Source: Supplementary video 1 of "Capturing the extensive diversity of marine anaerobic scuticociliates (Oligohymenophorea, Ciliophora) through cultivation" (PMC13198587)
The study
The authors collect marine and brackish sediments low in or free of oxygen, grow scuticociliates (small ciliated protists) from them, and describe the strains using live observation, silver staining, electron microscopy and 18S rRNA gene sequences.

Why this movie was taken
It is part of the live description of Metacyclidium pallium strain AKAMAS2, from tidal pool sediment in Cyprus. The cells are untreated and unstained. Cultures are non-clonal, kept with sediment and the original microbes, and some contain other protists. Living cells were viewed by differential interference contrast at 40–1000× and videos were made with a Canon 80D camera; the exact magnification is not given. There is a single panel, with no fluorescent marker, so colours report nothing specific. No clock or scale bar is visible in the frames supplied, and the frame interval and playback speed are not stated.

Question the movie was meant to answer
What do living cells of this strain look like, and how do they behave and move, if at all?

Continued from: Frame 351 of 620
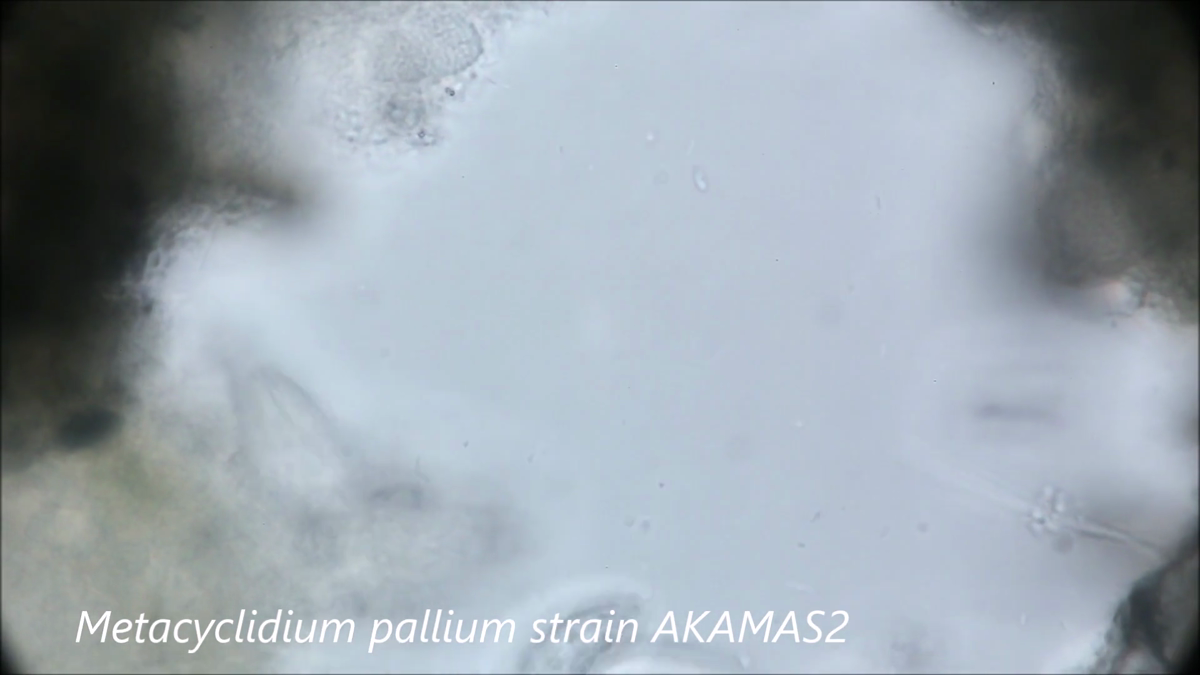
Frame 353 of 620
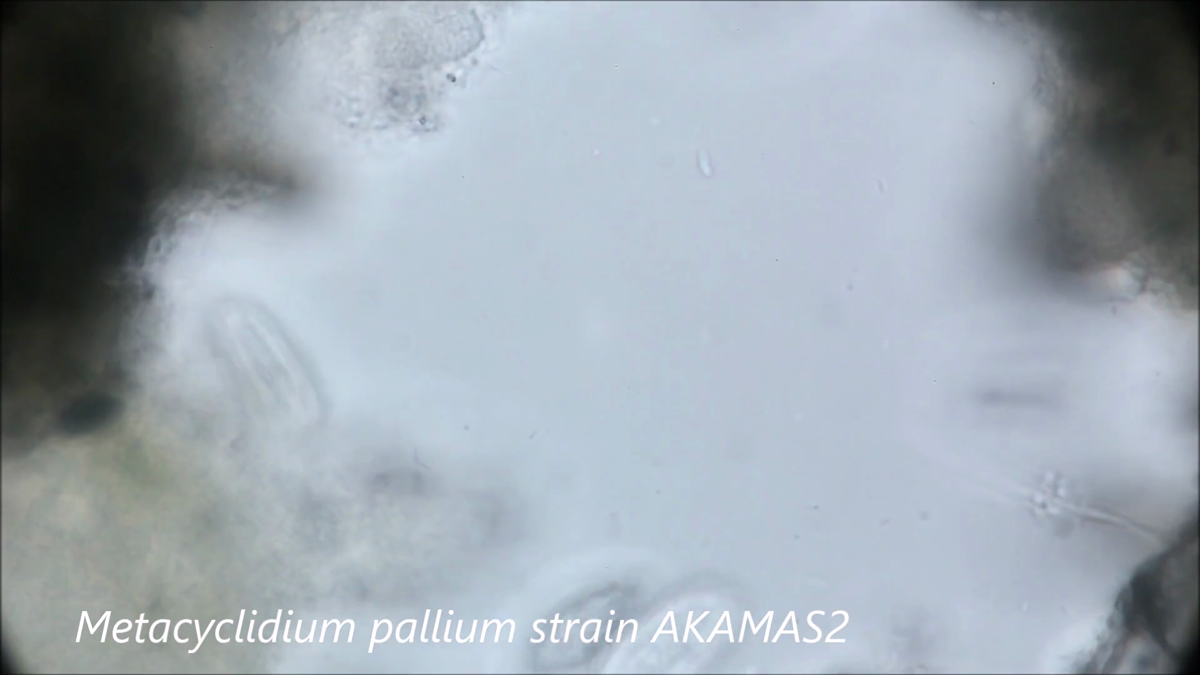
Two ciliates near the sediment are still swimming, each under its own ciliary power, while the attached community stays put. After allowing for a small stage drift, the cell over the sediment glides roughly a third of a body length along its long axis toward the biofilm-lined edge, mostly within one frame, and is then nearly still. This short burst fits a brief rise in body-cilia thrust. Its lengthwise ridges sharpen as it clears the hazy debris; they are probably ciliary rows, though a slight roll or change in depth would also reveal them.

At the near edge, a second, granular outline comes into view beside the first. It is probably another ciliate swimming in at a similar heading. They may simply overlap at different depths, so this is not evidence of contact or conjugation.

The small curved body in open water shifts only with the sediment, so it shows no swimming of its own here. No feeding is visible.

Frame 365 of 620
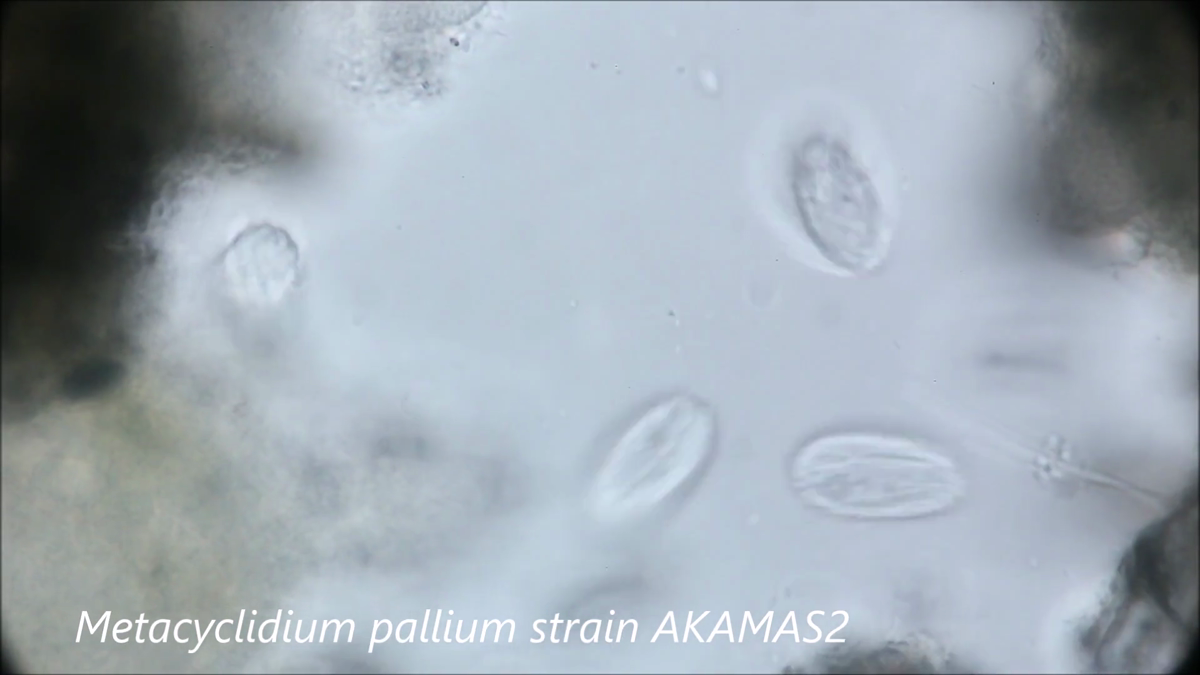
The ciliates are swimming back into the open water, each steering separately. One leaves the near edge and arcs onto a heading nearly perpendicular to its first; two others swim in from the opposite side, rising into focus. One passes close to the arcing cell, and neither visibly stops or makes contact. The former neighbour of the arcing cell stays behind, out of focus, so their earlier overlap was not a lasting pairing.

The cell near the biofilm tips on end and nearly pivots in place, its outline going from elongate to round within a few frames. This is end-on viewing, not encystment. Its scalloped rim supports the lengthwise ridges running around the body, with ciliary rows probably along them. The near-circular profile weakens my earlier suggestion of a flattened cell; tilt and focus probably explain more of the slender views.

The small curved body now shifts farther than the sediment, by swimming or by drifting in currents. No feeding is visible.

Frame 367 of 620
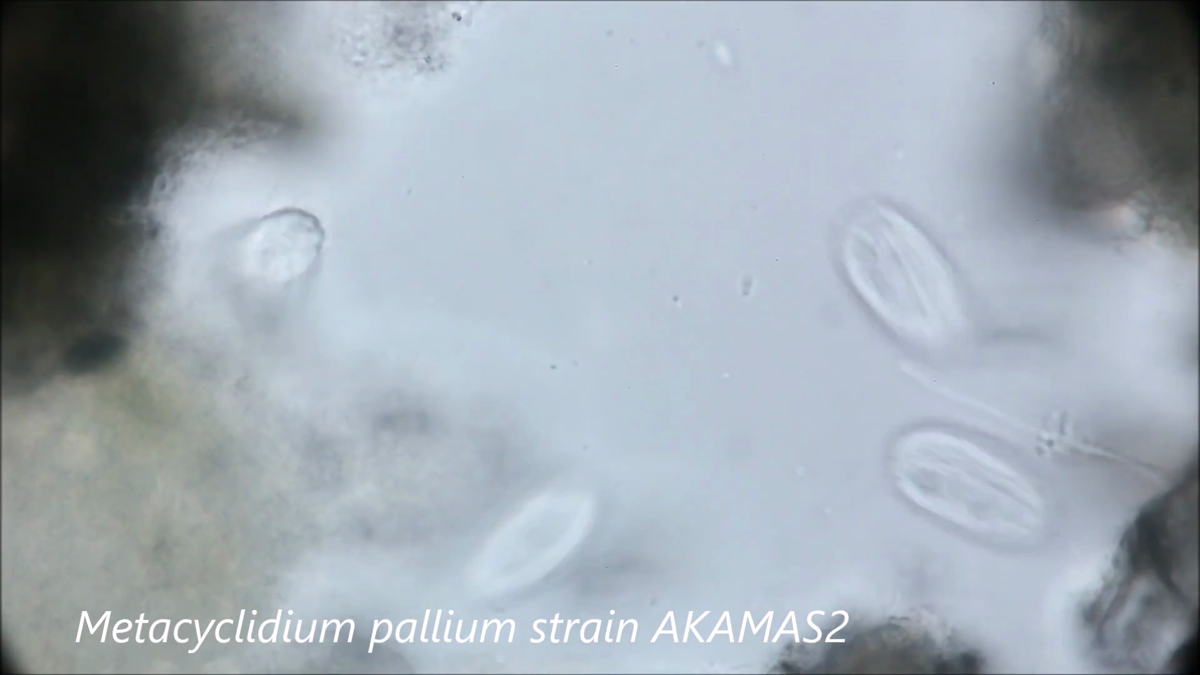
Three ciliates are running through the gap while the fourth, near the biofilm, stays almost in place and tips. Allowing for stage drift, one swimmer heads away toward the lower sediment by about a body length and blurs. The other two move toward the strand by roughly half to three-quarters of a body length, one veering by about 30 degrees. Free specks between them shift far less, so flow cannot explain these separate headings; each cell is probably setting its own ciliary beat. Two cells nearing the strand need not mean attraction to it.

One of these changes from granular to ridged within two frames. This is the best support yet that both textures belong to the same kind of cell, revealed by a change in focal depth, a roll, or both.

The tipping cell's round outline becomes oval, with a blurred flank trailing behind, confirming the end-on view. No spread paroral membrane or feeding is visible.

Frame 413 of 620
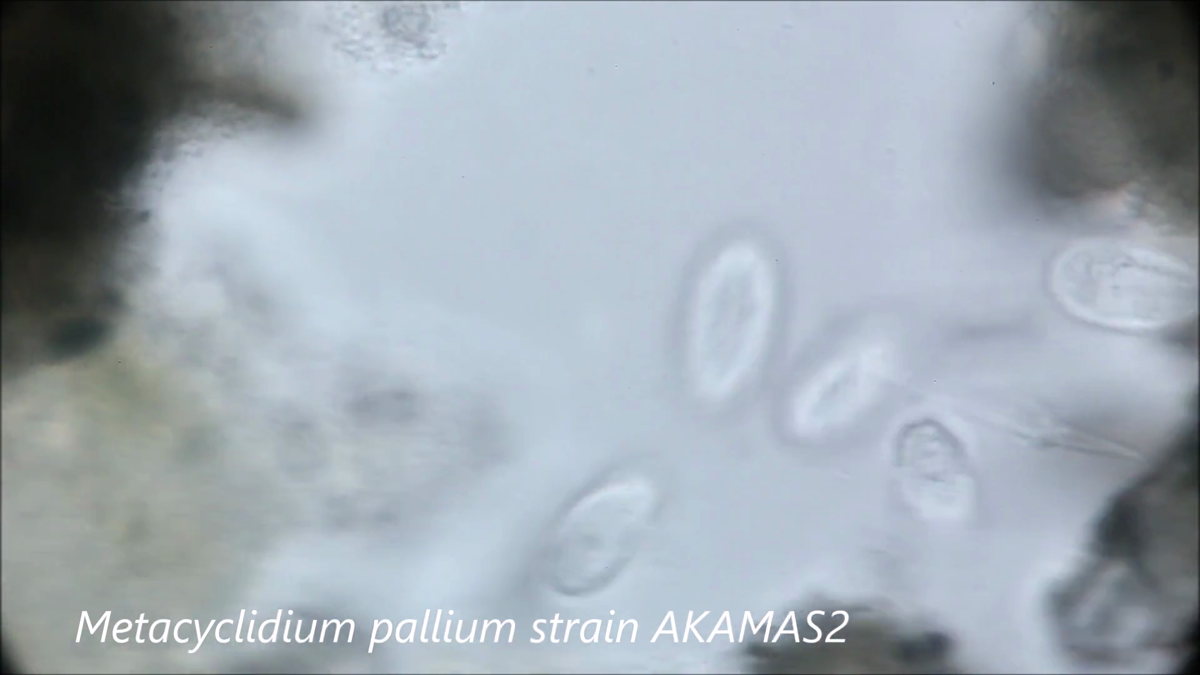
The ciliates go on swimming and turning in the gap, and five recognisable cells now share the view. Their number rises and falls as cells cross the edges or change depth: dark, slender shadows flanked by pale haloes drift through open water and in places sharpen into cells. The increase is therefore weak evidence for gathering at food or in a favourable oxygen zone.

Two ciliates change places beside the strand. The first swings slowly through several headings there for about twenty frames, then swims out into the open gap. The second emerges tipped from the lower grain, levels to show strong lengthwise ridges, crosses the strand without visibly bending it and takes up nearly the same spot, so it probably passes at another depth. The use of one place by successive cells could reflect food or shelter there, or simply the geometry of the gap. Two cells also lie side by side near the lower sediment, but their orientations soon differ, giving no sign of conjugation.

The second cell is packed with rounded inclusions as it emerges, probably including food vacuoles and hinting at earlier feeding. The cell now tipped below the strand rose from one of the dark shadows; its notched rim again fits ridges with ciliary rows. The streak near the strand stays put as cells pass over it, so it is either attached debris or a ciliate keeping station out of focus. No particle capture or spread paroral membrane is visible.

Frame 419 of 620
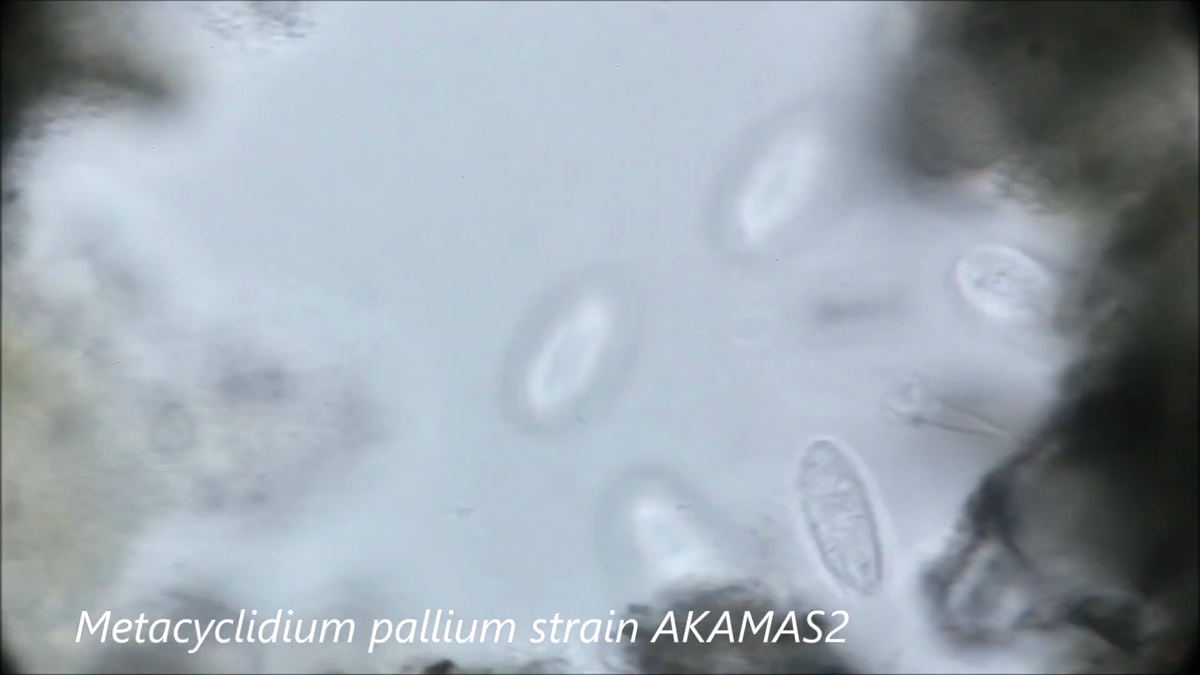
The five ciliates separate as three run in different directions and two reorient near the sediment, as expected if each controls its own ciliary beat. After allowing for stage drift, one runs about one and a half body lengths toward the lower sediment, mostly early, then slows and blurs at its edge. Two others swim the opposite way by more than a body length each, one passing close to it without stopping. Such crossing paths cannot come from bulk flow. The runners' interiors fade behind haloes, probably because they swim at other depths.

The notched, tipped cell below the strand levels into a slender, sharply outlined ellipse full of granules while advancing about half a body length. Because it is in focus, its slenderness is not just blur, correcting my emphasis on defocus. Conversely, the cell by the upper grain foreshortens almost in place, probably tipping. The oval body in the floc moves only with the floc, still fitting a resting protist or cyst. No feeding is visible.

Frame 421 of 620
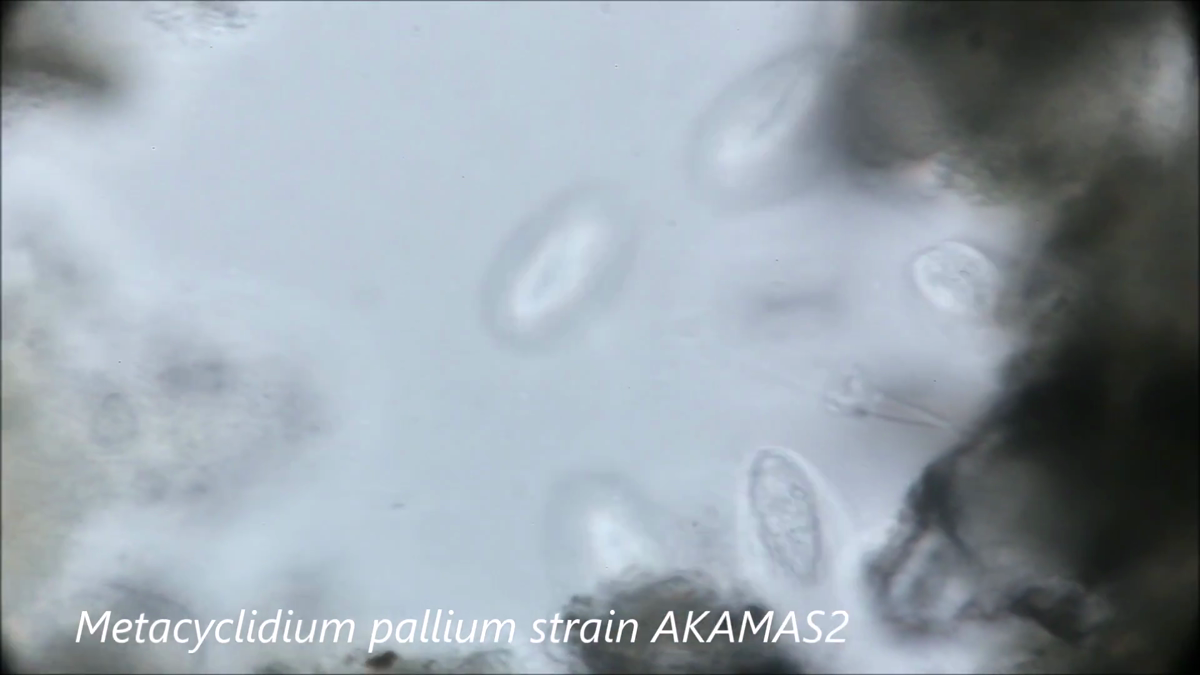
The ciliates divide into two that keep swimming and three that barely advance, so neighbours in the same water are at different phases of movement. After allowing for stage drift, the two open-water cells continue on nearly parallel headings, each covering roughly half a body length along its long axis, with the leader reaching the upper grain. A small particle in the gap moves almost exactly with the sediment, so flow is unlikely to carry them and body cilia probably supply the thrust. Their parallel paths are too brief to show coordination or attraction.

The slender cell below the strand has nearly stopped. Within one frame its outline becomes slightly shorter and its smooth margin gently scalloped, probably as a small tilt, roll or focus change brings surface ridges into profile. The cell by the upper grain stays foreshortened, while the one at the lower sediment fades without clearly leaving, probably through focus. No feeding or spread paroral membrane is visible.

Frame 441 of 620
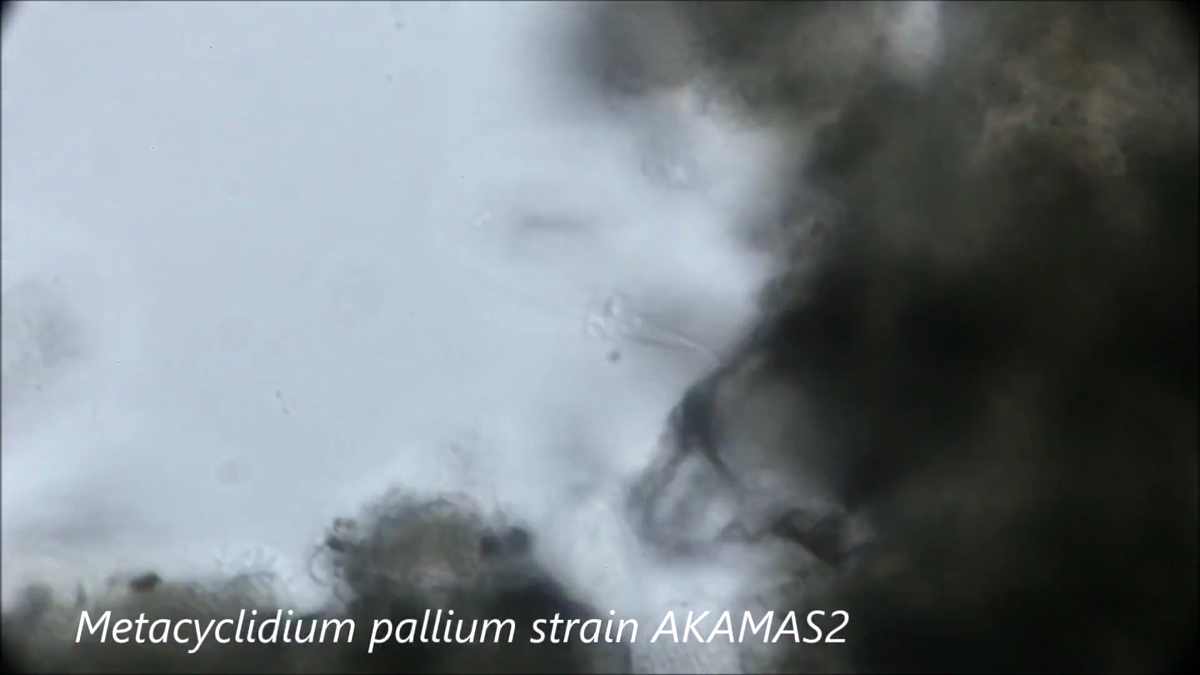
The ciliates disperse through depth as well as across the gap, so none is clearly recognisable by the end. After allowing for stage drift, the two near the upper grain still leave by their own swimming. A third rises from the lower sediment, tips from elongate to round, then shrinks and blurs. The strand stays comparably sharp, so the cell is probably swimming along the viewing axis, putting successively narrower parts of its body in focus. Its scalloped, nearly circular profile again fits ridges all around the body.

The cell between the strand and the far sediment swings through a large angle almost in place, then tips end-on. Its nested oval lines are probably ciliary rows converging toward a pole. The slender cell fades and reappears at nearly the same spot beside the debris, showing that disappearance need not mean departure. The streak by the strand also stays in place throughout.

The emptied view is therefore no sign of avoidance, especially as the stage has also moved. No feeding or spread paroral membrane is visible.

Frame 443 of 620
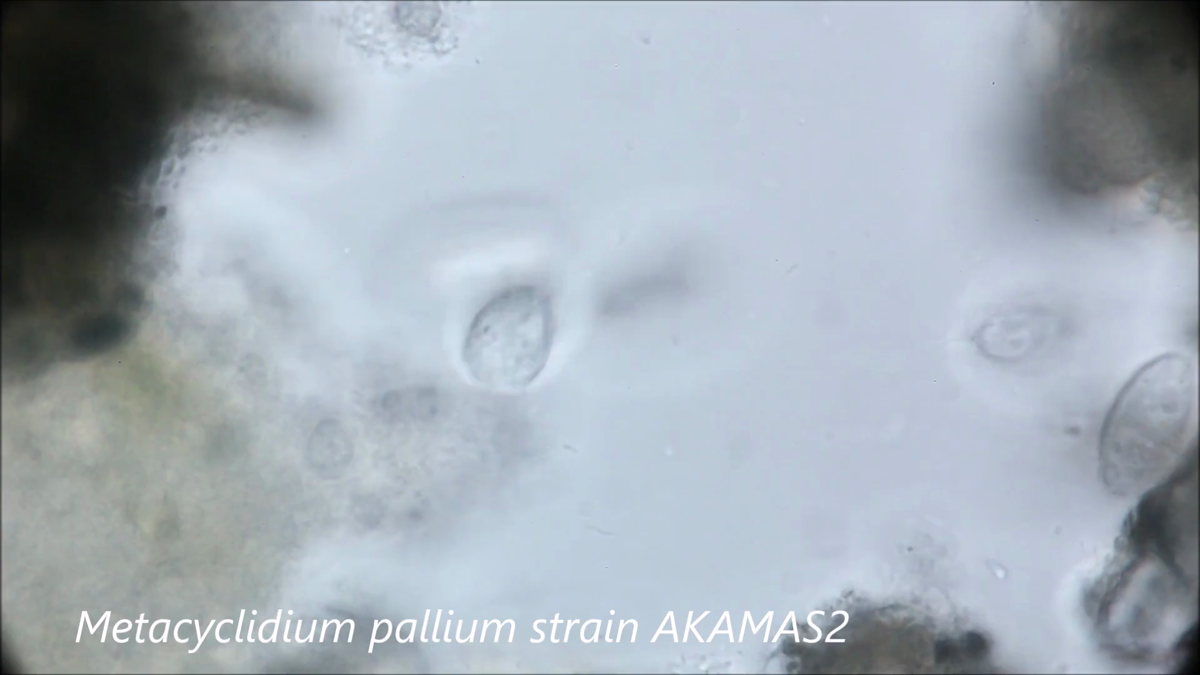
A ciliate beside the strand now resolves where the persistent dark streak had been, making it likely that the streak was this cell keeping station out of focus. The view jumps by several body lengths between neighbouring frames, as at a cut, so no movement can be measured and cells appearing here were not necessarily recruited. The lower clump and strand debris reappear in register, however. Measured against them, the cell lies within about a tenth of a body length of the streak's last position, with a similar long axis. The streak itself had shifted only about a quarter of a body length since the start of the movie. Debris at the same spot is not excluded, but it would have to coincide with the cell. Nested ovals near the cell's pointed tip again fit ciliary rows converging at a pole.

A sharply outlined cell lies against the lower sediment with rounded inclusions, probably including food vacuoles, while a shorter granular cell sits beside the floc, probably tilted. Broad bands beyond the granular cell could come from another, defocused ciliate, so they do not establish a spread paroral membrane. No feeding is visible.

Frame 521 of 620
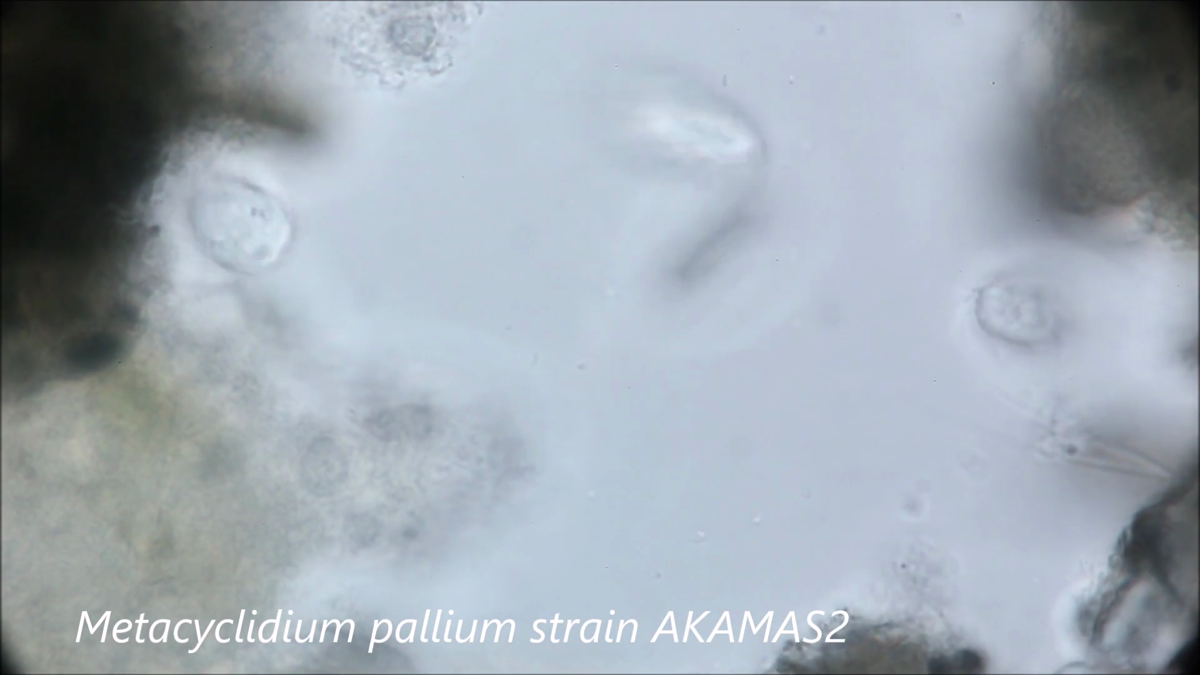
Two ciliates now hold station while others swim past, but the one in open water is not still: it wobbles rhythmically about one spot. Its heading swings by roughly 30 to 40 degrees and its image passes from sharp to blurred and back about once every 12 frames. The narrower pole sweeps two to three times as far as the broad, granule-packed pole, so the cell pivots near what is probably its rear. When that pole is sharp, a thin, straight thread trails from it in several cycles. This is probably a caudal cilium, perhaps with mucus, and it may loosely hold the cell. Its far end is not seen, so a free cell turning in a tight cone is equally possible. Granular, broad, slender and dark blurred views recur in these cycles, and the last of these makes the cell a dark streak now.

The cell by the far sediment tips from slender to nearly round and partly back, almost in place. In related Pleuronema, cells sometimes rest on debris between bouts of rotating swimming (PMC10304819). Station keeping could serve filter feeding, but no spread paroral membrane or capture is visible.

The cell at the lower sediment slides along the grain, tips end-on and leaves, uncovering the strand and its debris. Late on, a ridged swimmer crosses from the near edge and ends tipped beside the biofilm; browsing is possible, but contact is not shown.

